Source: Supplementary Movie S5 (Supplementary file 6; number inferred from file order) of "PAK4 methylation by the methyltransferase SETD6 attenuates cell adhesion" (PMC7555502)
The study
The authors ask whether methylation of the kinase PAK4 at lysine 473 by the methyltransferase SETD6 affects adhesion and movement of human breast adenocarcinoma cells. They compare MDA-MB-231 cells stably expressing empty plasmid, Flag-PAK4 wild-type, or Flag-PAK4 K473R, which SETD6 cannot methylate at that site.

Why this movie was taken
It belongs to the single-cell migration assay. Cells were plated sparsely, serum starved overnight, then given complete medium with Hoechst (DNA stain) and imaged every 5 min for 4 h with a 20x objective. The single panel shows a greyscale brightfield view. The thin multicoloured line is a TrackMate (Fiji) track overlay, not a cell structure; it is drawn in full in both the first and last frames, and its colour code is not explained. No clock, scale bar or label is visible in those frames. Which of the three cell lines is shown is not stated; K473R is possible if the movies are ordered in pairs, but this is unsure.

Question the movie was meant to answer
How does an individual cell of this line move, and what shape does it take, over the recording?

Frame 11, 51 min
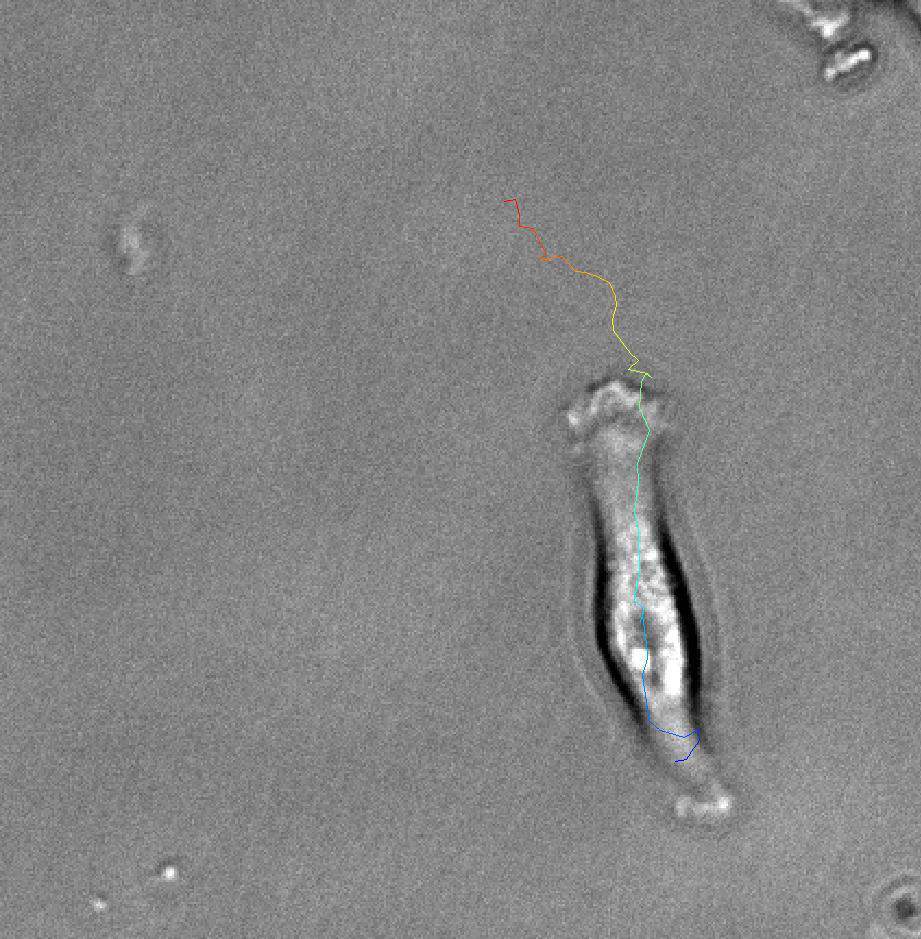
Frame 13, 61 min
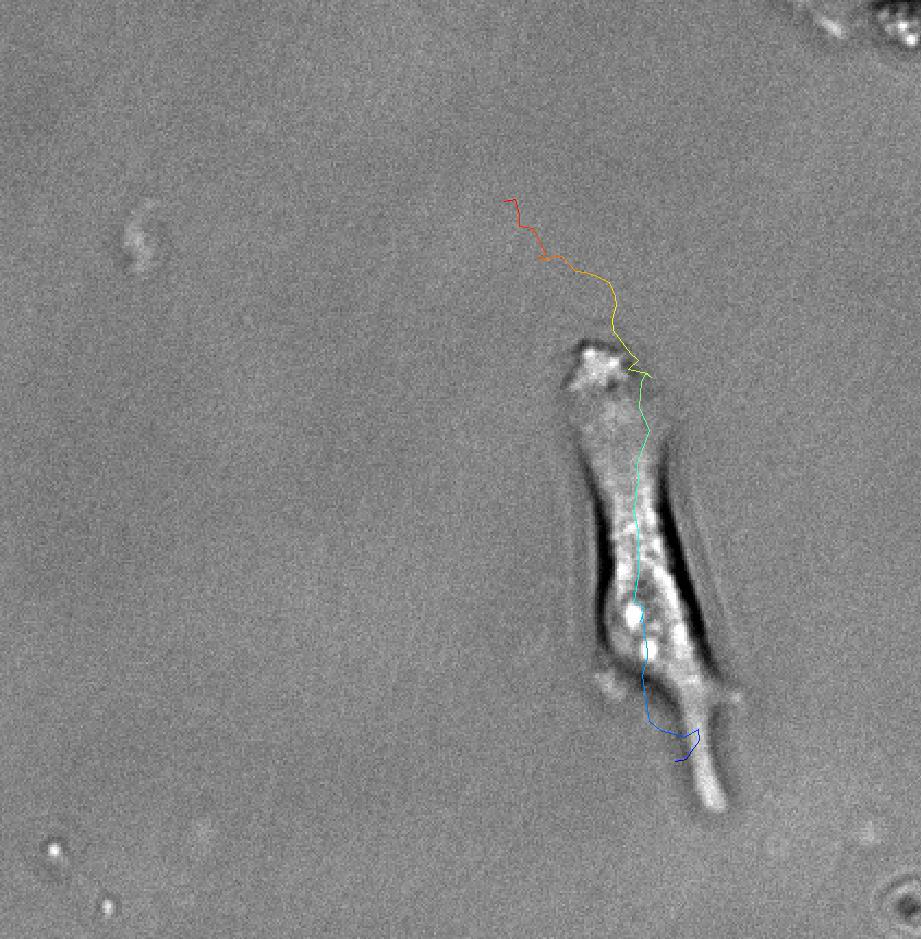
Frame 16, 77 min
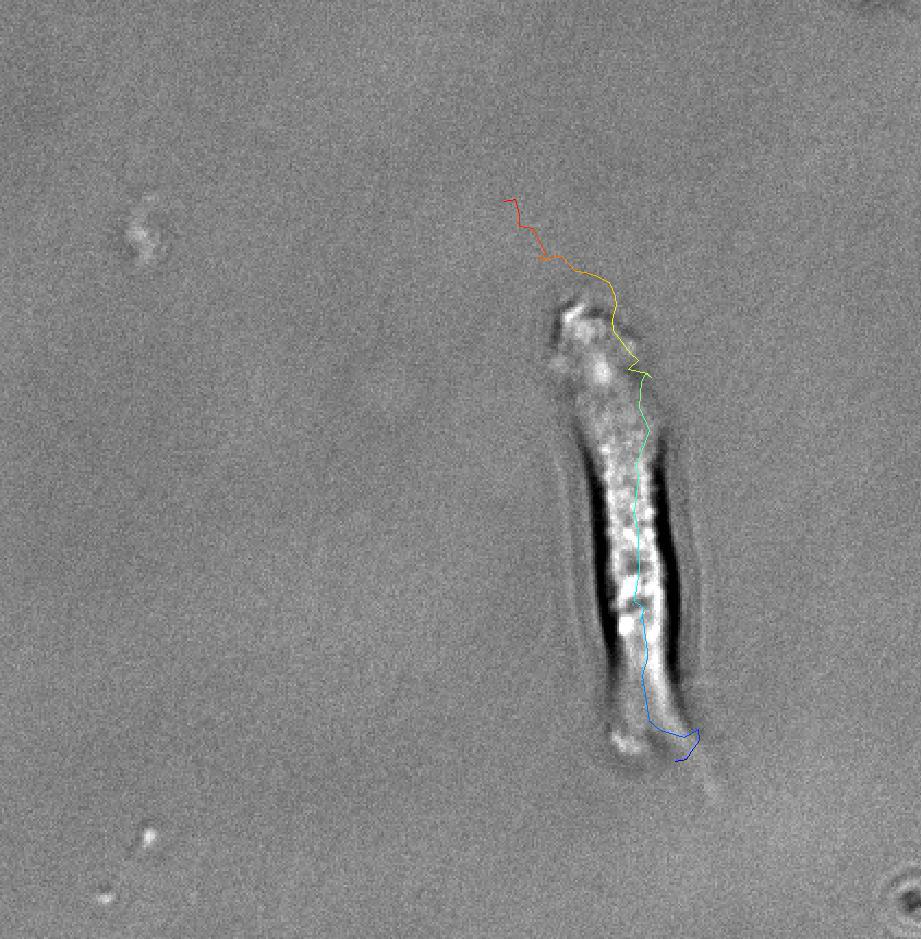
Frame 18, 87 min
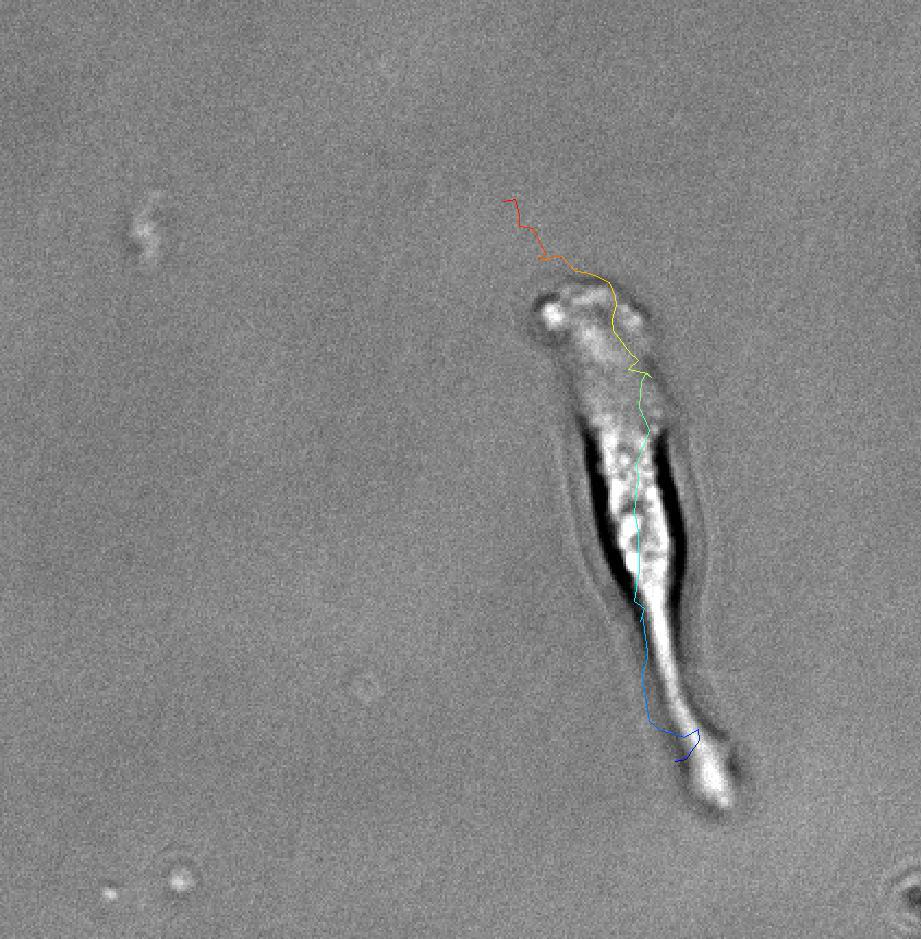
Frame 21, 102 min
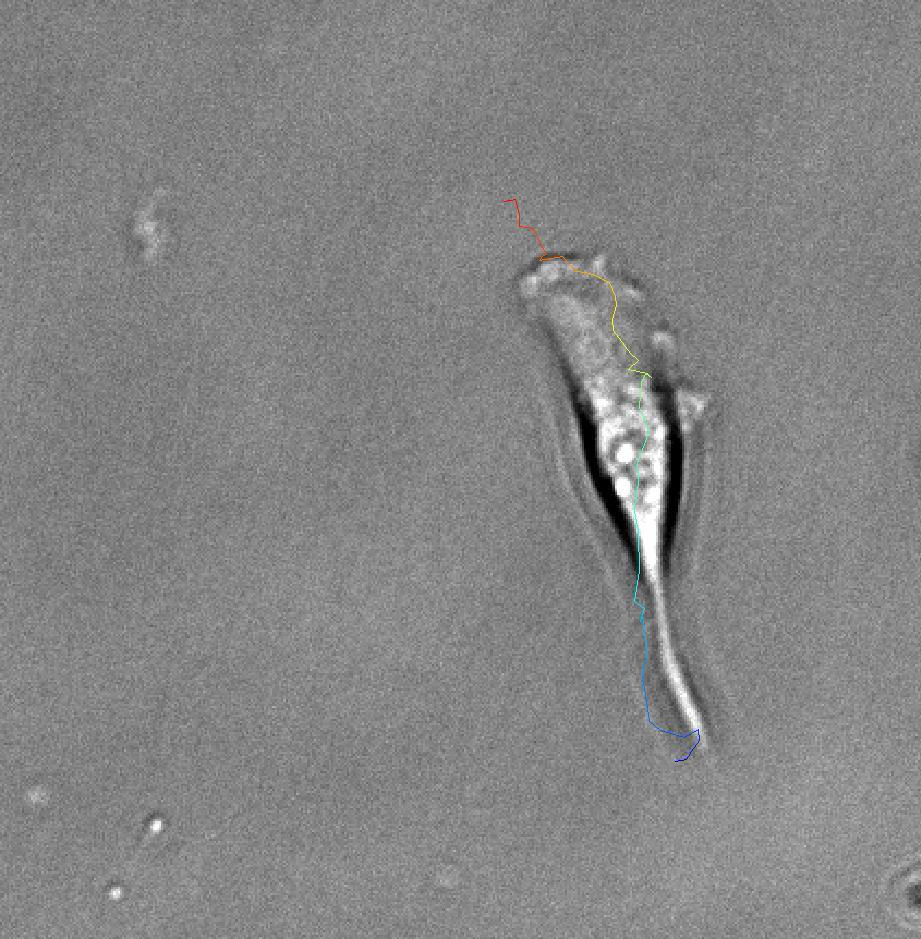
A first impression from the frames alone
The rear regrows repeatedly to the same two substrate spots, as if the endpoint were remembered. Seen: the tail tip of 51-61 min is lost by 71 min. By 82-87 min a new rear process has grown back to almost the same place, allowing for the small field drift. The second site recurs more often: the towed tail ends there at 117-123 min, drains by 133 min, and a process reaches the same area at 143-153 min. That process shrinks, and after further losses a long tail ends near there again at 225-240 min. The notes treat this as regrowth along one line, but ending repeatedly at two discrete places is more specific. Inference: retained integrin patches, deposited matrix or a retraction fibre too thin to resolve may mark endpoints as well as a path. A passive alternative is that a surviving membrane tether is refilled with cytoplasm.

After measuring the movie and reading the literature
Cell's tail regrows near its old line
One crawling breast cancer cell repeatedly lost and regrew its tail near the same line, but apart from one early repeat the tail did not stop at fixed spots, and why it regrew there was not tested.

What is missing comes first: no test here shows what guides the tail, and the sideways narrowness of its path was not compared with chance.

A migrating MDA-MB-231 cell tows a tail, loses it and pushes out another. Fig 6B identifies the cell as PAK4 K473R. The first reader proposed return to two remembered spots. One of the two holds, in one cell.

After drift correction (residual s.d. under 3 px), the early spot is real: tips lie at y=801-806 in frames 12-13 and 804-809 in frames 17-19, about 1 um apart along the line and 10-15 px across it by eye. A third, earlier visit is by eye only. The body edge sat at a similar place before both regrowths, so equal protrusions would meet there without memory; a uniform null gives 9-25%.

The later spot fails. Its reference is a towed end that paused. Five later extensions end +0.5, -15, -6.4, -10.7 and +4 um away, 1 of 5 within 2 um, no closer than uniform placement (P=0.38; tips partly hand-read). The last was still lengthening over frames 45-48.

What appears to repeat is a line, with sideways scatter of 0.7 um s.d., but I followed only processes on that line. Other processes form off it: a lower-left lobe at frames 14-16, a long right process at 23-31, and lobes on both sides at 34-43. A remnant is visible in 1 of 5 gaps (frames 26-28), partial in 1 (frame 14) and not seen in 3. Fibres below brightfield resolution are possible. Ruffled tips suggest active protrusion (inference).

The best account is re-protrusion near a recently vacated line, perhaps helped by retraction fibres (45%). Plain geometry of an elongated cell is nearly as likely (40%).

None of the five other movies clearly shows return to fixed endpoints by eye: the other K473R cell regrows its tail with ends that step forward, an empty-vector cell re-extends a process beside a nearly stationary body, another shows no common endpoint, and the wild-type cells have no long tail.

The source passages and figures examined cover speed, distance and shape, not tail regrowth. The nearest opened papers are on retraction fibres guiding respreading after division (PMC7614879) and footprints guiding whole-cell paths (PMC8257581). Only a single-cell description is left as new. A decisive test would label membrane and adhesions and cut the remnant, over many cells.

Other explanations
1. Geometry without guidance, about 40%. For: site B endpoints do not differ from uniform (P=0.38); at site A the body edge was similar before both regrowths (y about 725-765 at f10, 755 at f16), and the uniform chance of agreement within 8 px is 9-25%; an elongated cell tends to protrude along its axis; off-line processes occur. Against: the remnants at f26-28 and f14.
2. Remembered endpoints from integrin patches or deposited matrix, about 8%. For: site A returns within about 1 um along the line. Against: site B, the still-lengthening last tail, MOESM5 ends stepping forward by eye; no marker imaged.
3. Passive refilling of a tether only, about 7%. For: f26-28. Against: broad ruffled tips; nothing detected at f15, f35, f42, although a tether below resolution is possible.
Artefact: drift, overlay and duplicate frame were checked and do not create the tails.

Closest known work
Nearest opened: PMC7614879 (selected passages): retraction fibres act as memory of shape and guide daughter-cell respreading. Same idea: remnants guide re-extension. Differs: after mitosis, MCF10A. PMC8257581 (selected passages): MDCK cells leave fibronectin and laminin footprints and reverse at the edge of visited ground. Differs: whole-cell reversal on printed lines over hours. Left as new: only the description of tail regrowth near one line in one interphase cell, with guidance untested.
Openings only: PMC6863396, PMC11473597, PMC7617726. Eight searches returned no paper whose title or opening describes an interphase tail returning to fixed endpoints; this is limited to title and abstract matching.

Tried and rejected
Unsmoothed registration locked to fixed camera pattern; smoothing fixed it. The bottom-right ring gave poor matches in many frames. One script failed on a missing module. The contiguous tip finder stops early in several frames (24, 29-31, 48-49), misses the frame 6-7 tip and gives lower values than the eye for f37, f40 and f44 (440, 470, 440 or 450 against 475, 540, 508), so those maxima are hand-read from a check. Site B's P value therefore rests on hand-read positions. Uniform nulls use range ends that I chose, and successive tips are not independent. Lateral null not run. Other movies not registered or quantified.

